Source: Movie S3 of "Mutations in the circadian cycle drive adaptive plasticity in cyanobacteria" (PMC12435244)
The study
The authors grew the cyanobacterium Synechococcus elongatus PCC 7942 for about 1,200 generations under continuous strong light, high temperature and high CO2, sequenced the evolved strain, and put its mutations one by one into the wild type to test what each does.

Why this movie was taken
It is one of four matching time-lapses (wild type, evolved strain, two single mutants). This one shows the sasAΔ30 mutant, in which an early stop codon removes the last 30 amino acids of SasA, a kinase that phosphorylates the circadian regulator RpaA. Cells carry YFP_LVA under the promoter of sigC, a clock-controlled gene, so YFP reports that promoter's activity. The frames show green and red signals; the text does not say which is which (green is probably YFP, red probably the cells' own pigment fluorescence). Cells were presynchronised in light-dark cycles for 72 h, then filmed in continuous light (60 µmol photons m−2 s−1) at 30 °C and atmospheric CO2. Printed clock 0 to 70.50 h, about 45 min per frame if evenly spaced. Scale bar 10 µm.

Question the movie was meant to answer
How does sigC promoter activity in single cells behave over about three days of continuous light in this mutant?

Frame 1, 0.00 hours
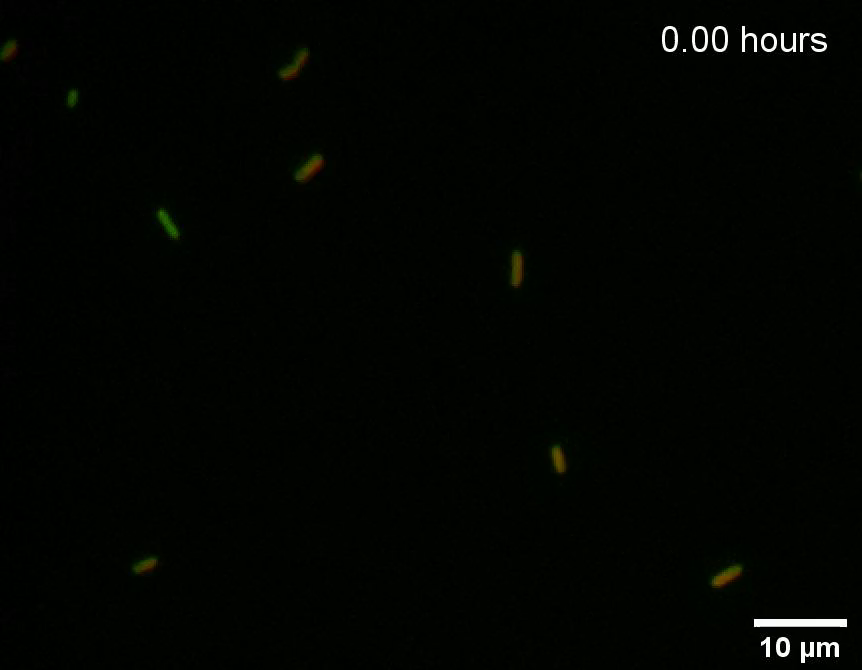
These rod-shaped cyanobacteria each carry a circadian clock that normally times gene expression even in constant light. From other work, KaiA, KaiB and KaiC drive a roughly 24 h cycle of KaiC phosphorylation. SasA docks on KaiC through its N-terminal domain, autophosphorylates and passes phosphate to RpaA, while CikA promotes RpaA dephosphorylation; RpaA~P then switches dusk genes on and restrains many dawn genes. Losing 30 residues from SasA's C-terminal end, where the ATP-binding kinase domain lies, probably weakens this output while leaving the Kai oscillator largely present. The LVA tag makes YFP short-lived, so its level should follow sigC promoter activity, and the movie tests whether that activity still cycles.

At release into continuous light, the founders are isolated rods about 2–4 µm long, and one bent rod may be dividing. Most combine modest YFP with pigment fluorescence, so the promoter is probably weakly active; the edge offset between the signals looks like channel misalignment. Two cells show almost no pigment signal and may be damaged, so their apparent YFP could be autofluorescence. The light-dark cycles should have aligned the cells' phases, but one frame cannot show rhythm or synchrony.

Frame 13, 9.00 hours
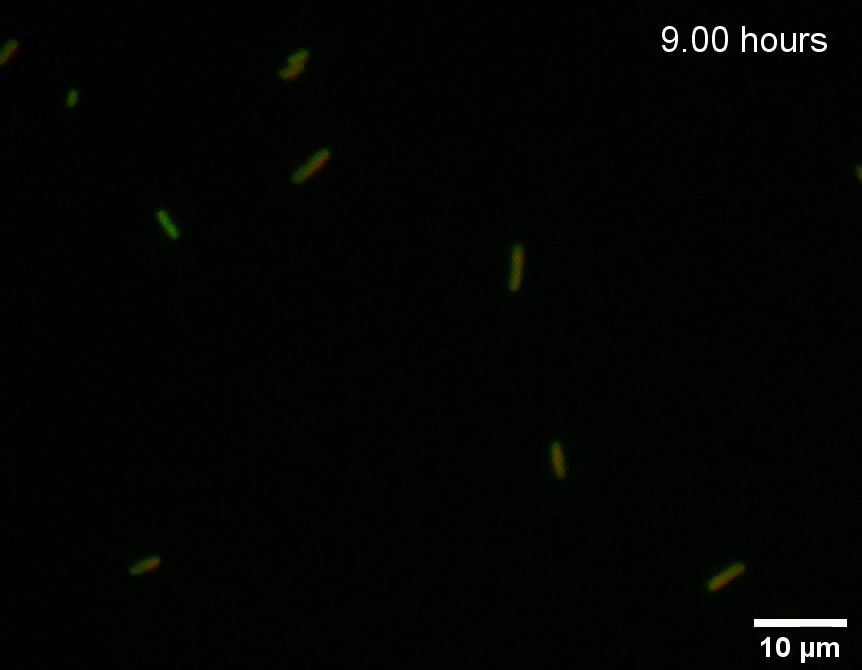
The pigmented mutant cells are growing but have not visibly switched on sigC. They lengthen with little change in width, as expected if new wall is inserted along the rod's sides: two go from about 4 to 5 µm, and shorter ones also extend. A gain of about 25–30% in 9 h implies a doubling time near a day, so they are photosynthesising, though slowly in this modest light. The bent founder did divide, or had already divided: its halves now slide past each other as separate cells.

YFP stays modest, with no clear shared rise. Pigment fluorescence drops by roughly a third within 1.5 h, YFP by only about 15%, and pigment partly recovers by 9 h; a reversible adjustment to the light probably explains this better than lasting bleaching. Because growth dilutes YFP and the LVA tag speeds its degradation, persistent signal would need continued synthesis, unless much of it is background. The two pigment-poor cells neither grow nor fade much, even during the early dip, supporting damage and autofluorescence. Nine hours is under half a cycle, so rhythm loss remains untested.

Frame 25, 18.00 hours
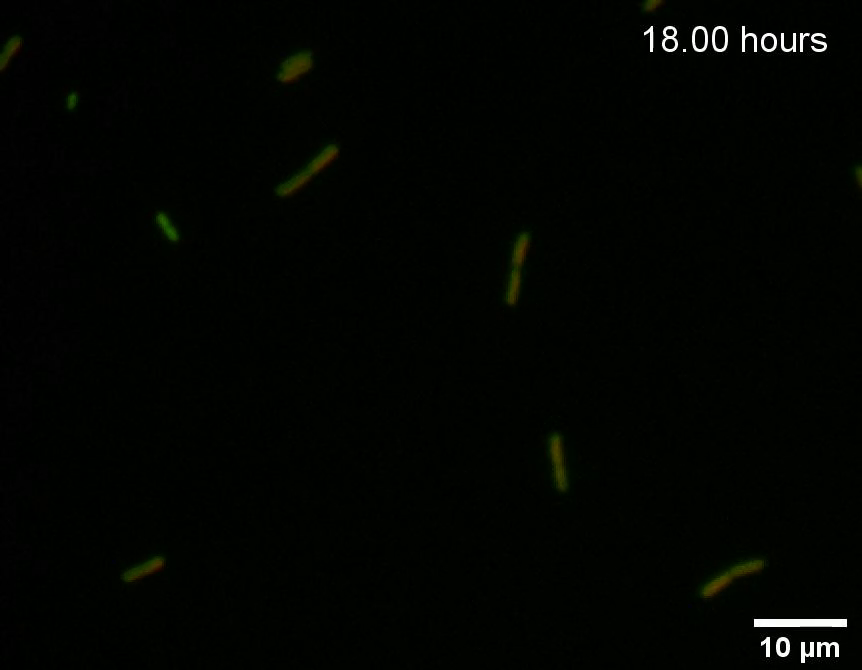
The mutant cells now grow faster and reach division, still without a clear shared pulse of sigC activity. Several rods lengthen by about 55–60% in 9 h, from roughly 5 to 8 µm, so their doubling time is nearer 14 h than the day estimated earlier, probably because they have adjusted to the light. From about 15 h the central rod constricts at midcell, and by 18 h a gap separates its halves; the rod near the scale bar bends at its division site as its daughters part. FtsZ probably drives this constriction. The longest upper rod is also pinching. In other work the clock gates division through SasA and RpaA, but similar cell size could equally explain this timing.

YFP stays low or falls slightly, and the new daughters match each other, as expected from shared cytoplasm. Eighteen hours covers most of a cycle, so a large swing looks less likely, though a shallow one could be missed. The two pigment-poor cells still do not grow.

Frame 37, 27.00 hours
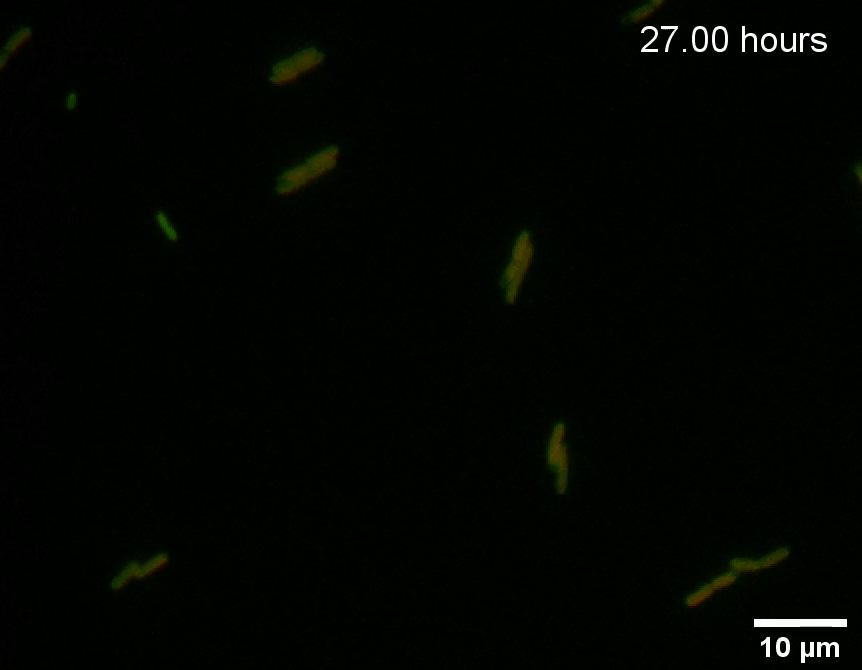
Nearly every pigmented mutant cell is now growing and dividing, while the sigC promoter stays low and flat. In the second upper and central pairs, the outer poles barely move as the daughters lengthen, so their inner poles slip past each other and they come to lie side by side, probably because adhesion or friction resists end-to-end pushing. The first upper pair, already side by side, and the pair near the scale bar instead extend outward. Each daughter near the scale bar goes from nearly 4 to about 6 µm, and by 27 h both pinch or bend at midcell, a second round about 10 h after the first.

Divisions are staggered: the rod below centre parts at about 21–24 h, the lower-left one at 25.5–27 h. That argues against a tight shared gate and fits size-driven timing, although few cells are sampled.

YFP shows no shared peak, and sisters match within about 10%. Their pigment signal can differ by 30–40%, so sisters may inherit unequal shares of pigment-bearing membrane. The record now spans a full nominal 24 h cycle, so low-amplitude or lost sigC rhythm is more likely, as expected if truncated SasA weakens signalling to RpaA. A shallow rhythm remains possible.

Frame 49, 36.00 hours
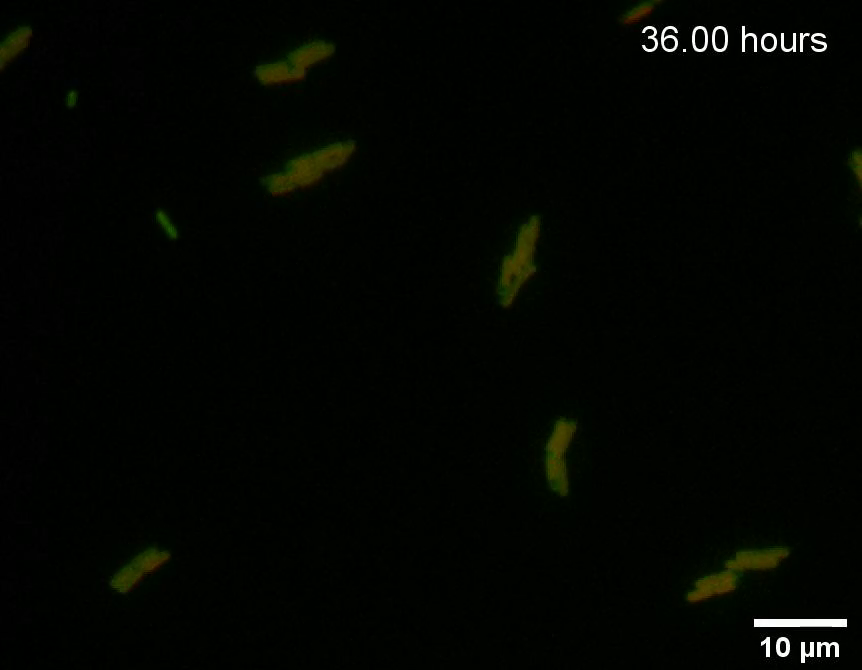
The mutant cells keep growing steadily and build small microcolonies, and sigC activity stays low. Near the scale bar, the second-round daughters slide from end-to-end to overlapping, side by side. The outer poles of this group hardly move while the cells lengthen inside it, so the friction proposed for the second upper and central pairs seems to act here too. The lower-left sisters do the same. The two upper groups and the central group instead extend by about 2.5 µm. In the central group, one inner pole swings outward at 34.5–36 h and opens a gap, probably because growth stress overcomes cell-to-cell adhesion.

YFP shows no clear peak or trough across these lineages. In a 24 h rhythm, 36 h would be opposite in phase to 24 h, so the absence of contrast further weakens the case for a strong oscillation. The larger pigment-poor cell fades slightly, perhaps by bleaching, whereas growing cells roughly hold their signal despite dilution. This fits low, continuous expression, although newly made autofluorescence could contribute.

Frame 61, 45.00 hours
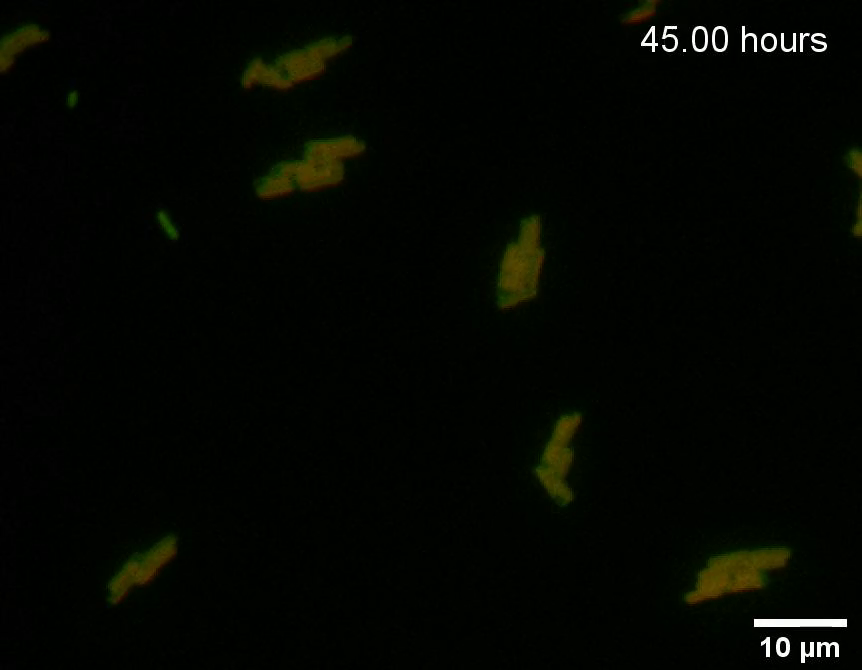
The mutant cells keep growing and dividing, and their microcolonies are becoming compact sheets while sigC activity stays low and steady. Near the scale bar, the two overlapping pairs merge into one block by 45 h, though its outermost poles barely move. In the central group, the gap that opened earlier fills by about 42–43.5 h as the cells widen the cluster rather than lengthen it. Below centre, the lower cells pivot together from about 42 h, so by 43.5–45 h the microcolony is sharply folded between its two halves, probably because they push against each other while still adhering. End cells of the first upper group also splay apart by 45 h.

The lower-left sisters now extend the group from about 7 to 9.5 µm and overlap less, so friction does not hold outer poles fixed throughout a lineage's growth.

YFP shows no obvious shared pulse nearly two nominal cycles after release. Pigment fluorescence rises by almost a fifth while YFP gains only about 5%; packing should lift both, so cells probably accumulate pigment or use absorbed light differently. Absent or very weak sigC rhythm remains the best reading.

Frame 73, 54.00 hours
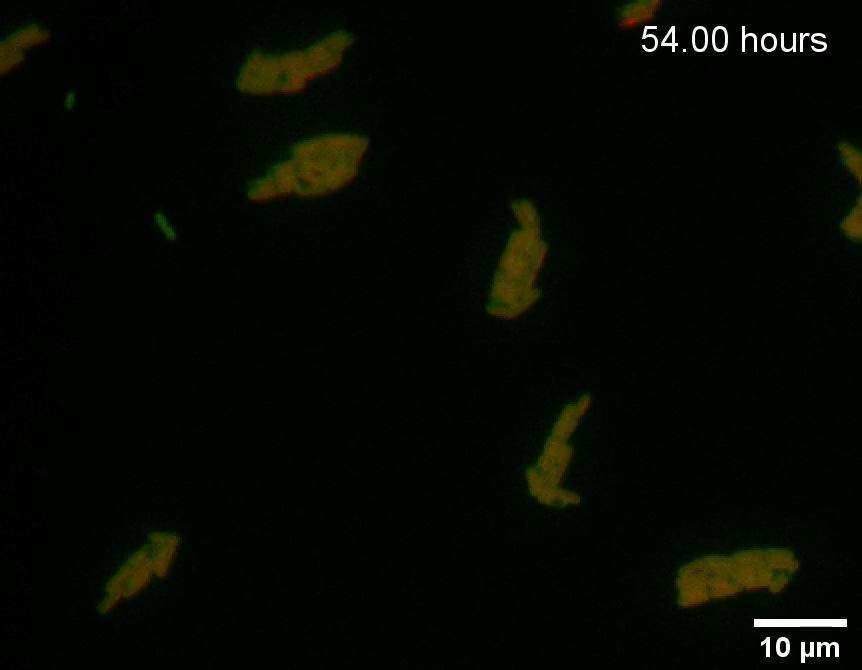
The mutant cells keep growing and their microcolonies widen into two-row sheets, still without a visible shared pulse of sigC activity. Near the scale bar, staggered ends fill in from about 48 h as cells lengthen and divide. By 52.5–54 h a cell at one end swings outward and opens a small gap, and end cells in the central and lower-left groups also tilt away from their neighbours. Growth stress probably turns these less confined end cells after division, while adhesion keeps interior cells aligned. Below centre, the lower end folds further outward from about 49.5 h, while the opposite arm stays in single file and extends by about 2 µm.

YFP remains low and similar among relatives into the third nominal cycle, so drifting apart in phase is a poor explanation for the missing rhythm: desynchronised but strong clocks should produce bright and dim lineages. The non-growing cells fade further, probably by bleaching. Weak clock output from truncated SasA fits, but the movie does not report the Kai oscillator itself.

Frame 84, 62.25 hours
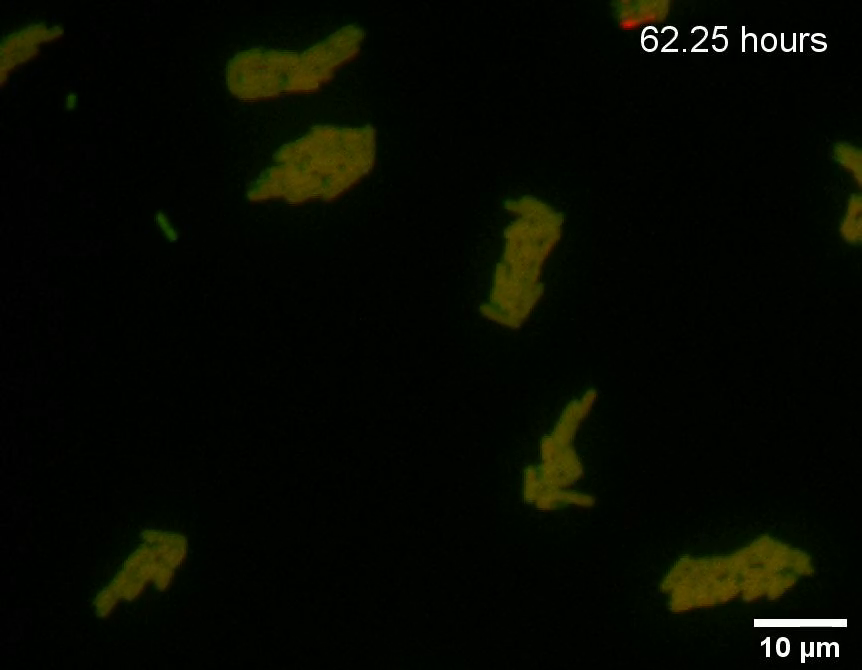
The mutant cells keep growing and dividing at a similar pace, still without a distinct sigC pulse. Near the scale bar, the microcolony lengthens from about 13 to 16 µm; growing cells fill the gap opened at 54 h by about 57–58.5 h, then the sheet bends near its middle. The second upper group instead widens as cells fill in beside its tapered end. In the central group, the loose end cell turns almost crosswise. Below centre, middle cells bulge sideways while the straight arm's tip barely advances, so growth there probably relieves compression by buckling.

Pigment fluorescence seems to fall slightly relative to YFP across the colonies from about 57 h. Pigment dimming or a focus change could explain this, so it is weak evidence for a shallow sigC rise. One cell at the field's edge has much stronger pigment fluorescence than its neighbours, possibly because stress leaves more absorbed light unused by photosynthesis. YFP otherwise stays similar among relatives, so strongly damped or absent rhythm remains likeliest.

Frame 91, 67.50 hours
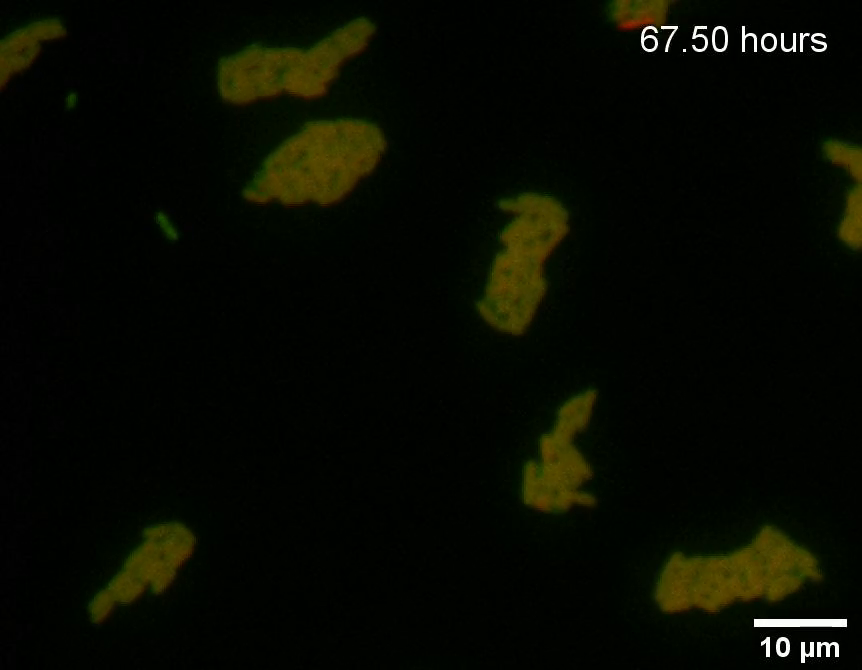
The mutant cells keep growing, and their microcolonies now fill in as well as extend, with no sigC pulse emerging. The second upper group spreads from about 74 to 91 µm², roughly a quarter more area in 5 h. This implies doubling in about 17 h; across the six main microcolonies doubling took about 14 h between 27 and 45 h, so growth has probably slowed a little, perhaps through crowding or shading. Its angular, stepped edge becomes a smoother oval as elongating cells close the notches. In the central group, cells fill beside the crosswise end cell, while a hooked cell still projects at the opposite end.

Below centre, the arm's tip again stays almost fixed while its cells thicken the arm, clearly by 66–67.5 h. They probably slide or buckle alongside one another, supporting the compression idea.

YFP stays similar among relatives. The possible shallow rise noted at 62 h has not developed into a clear peak, so it was probably pigment dimming or focus. Nearly three nominal cycles without a strong swing fit weakened SasA–RpaA output.

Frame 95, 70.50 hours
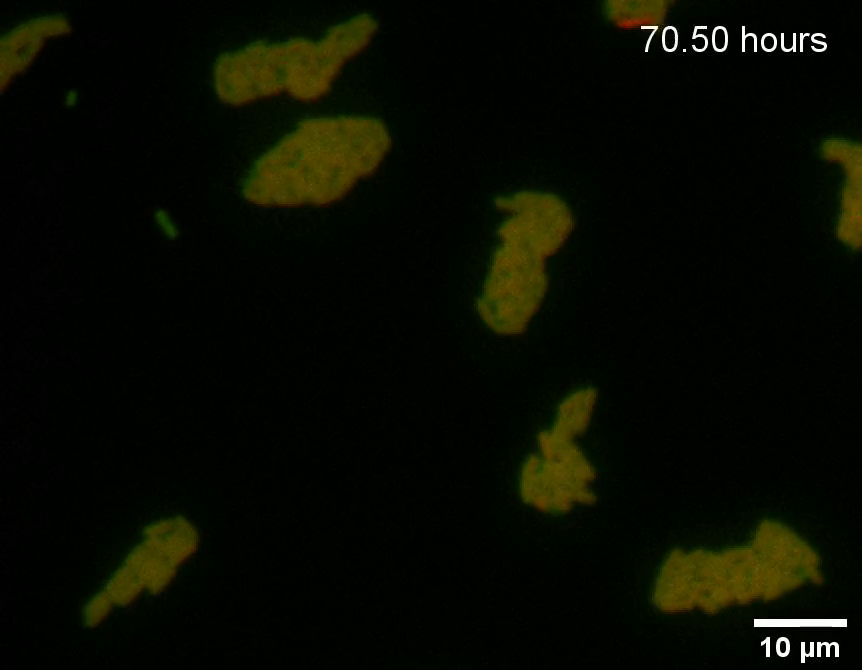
The mutant cells are still growing at the end of the record, and sigC activity shows no daily pulse. Growth goes partly into the gaps between neighbours. In the second upper group, cells round off the tapered end, while below centre they close much of the notch beside the projecting cell, and the arm's tip again barely moves. The lower-left and first upper groups instead lengthen by roughly 1 µm, so cells probably expand wherever adhesion and neighbours resist least.

YFP stays similar between and within microcolonies. After removing its slow drift, a daily component accounts for at most about 3% of the mean signal in any of the six main microcolonies. In the wild-type movie the same reporter peaks near 16, 41 and 66 h, swinging by about 40% of its mean, so the missing rhythm belongs to the mutant rather than to the reporter or the light. Truncated SasA probably drives RpaA poorly. Two limits remain: YFP may lie near autofluorescence, masking a shallow rhythm, and KaiC could still cycle unseen. Growth clearly continues without a visible sigC rhythm.

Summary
In other work, KaiA, KaiB and KaiC keep daily time in these cells, and SasA passes that timing to RpaA by phosphorylation. Here SasA lacks its last 30 residues, which probably weakens the relay. Short-lived YFP reports sigC promoter activity.

Isolated founders carried modest YFP at 0 h. Within 1.5 h pigment fluorescence fell by about a third and YFP by about 15%; by 9 h the cells had elongated slowly. Growth then quickened to a doubling time of about 13–15 h: by 18 h several rods were dividing, and later divisions were staggered between lineages. From about 18 to 36 h sisters slid alongside one another, and by 45 h they formed compact sheets. Adhesion probably held neighbours together while growth stress bent sheets and turned end cells outward, as at 54–62.25 h. By 70.5 h growth had filled many gaps, with doubling slowed modestly to about 16–18 h after 45 h. YFP stayed similar among relatives. From about 24 h to the end YFP drifted up by roughly a quarter and pigment by roughly half, probably through pigment build-up and packing, with no distinct pulse.

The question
In this mutant sigC promoter activity shows no detectable daily rhythm through nearly three nominal cycles. Apart from the early dip and slow upward drift, a daily component is at most about 3% of mean YFP in any main microcolony. Wild-type cells with this reporter, in the matching movie, peak near 16, 41 and 66 h and swing by about 40% of their mean, as in published single-cell work, where sigC peaks once every 24 h (PMC5199125). The other single mutant also pulses daily, near 20, 44 and 68 h, whereas the evolved strain's single growing colony brightens without daily pulses. These pulses support the YFP assignment, and the wild-type contrast ties the loss to the mutant, although reduced RpaA phosphorylation is inferred, not seen. Relatives match, which argues against strong rhythms hidden by phase drift. A shallow rhythm could still be masked if YFP lies near autofluorescence, display scaling may differ between movies, and KaiC could still cycle unseen.

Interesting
1. One cell at the upper edge shows stronger pigment fluorescence than its neighbours from about 33 h to the end, and seems to stay about the same size while they multiply. It may use absorbed light poorly, from photosystem damage or detached antennae. Similar pigment-bright cells occur in the other single mutant's movie, so truncated SasA need not be the cause. The difference is clear, the cause uncertain. Chlorophyll and phycobilin spectra, single-cell fluorometry and lineage tracking would test it.

2. Founders leave unequal descendants mainly because they start unequal. By 70.5 h the lower-left microcolony covers about half the area of the second upper one, but its founder was also little more than half as large. The six main founders each expand about 20–27-fold, so there is little sign of inherited growth differences. I am fairly confident; outline blur limits founder size. Cell-by-cell segmentation would refine it.

3. Two pigment-poor cells never grow, yet lose only about a third of their YFP-band signal over 70 h. LVA-tagged YFP should vanish quickly. In the wild-type movie, comparable non-growing cells stay bright while growing cells lose more than half their signal in 6 h. This is probably autofluorescence, or YFP spared because proteolysis has failed. Reporter-free cells, emission spectra and a viability dye would distinguish these and set the background.

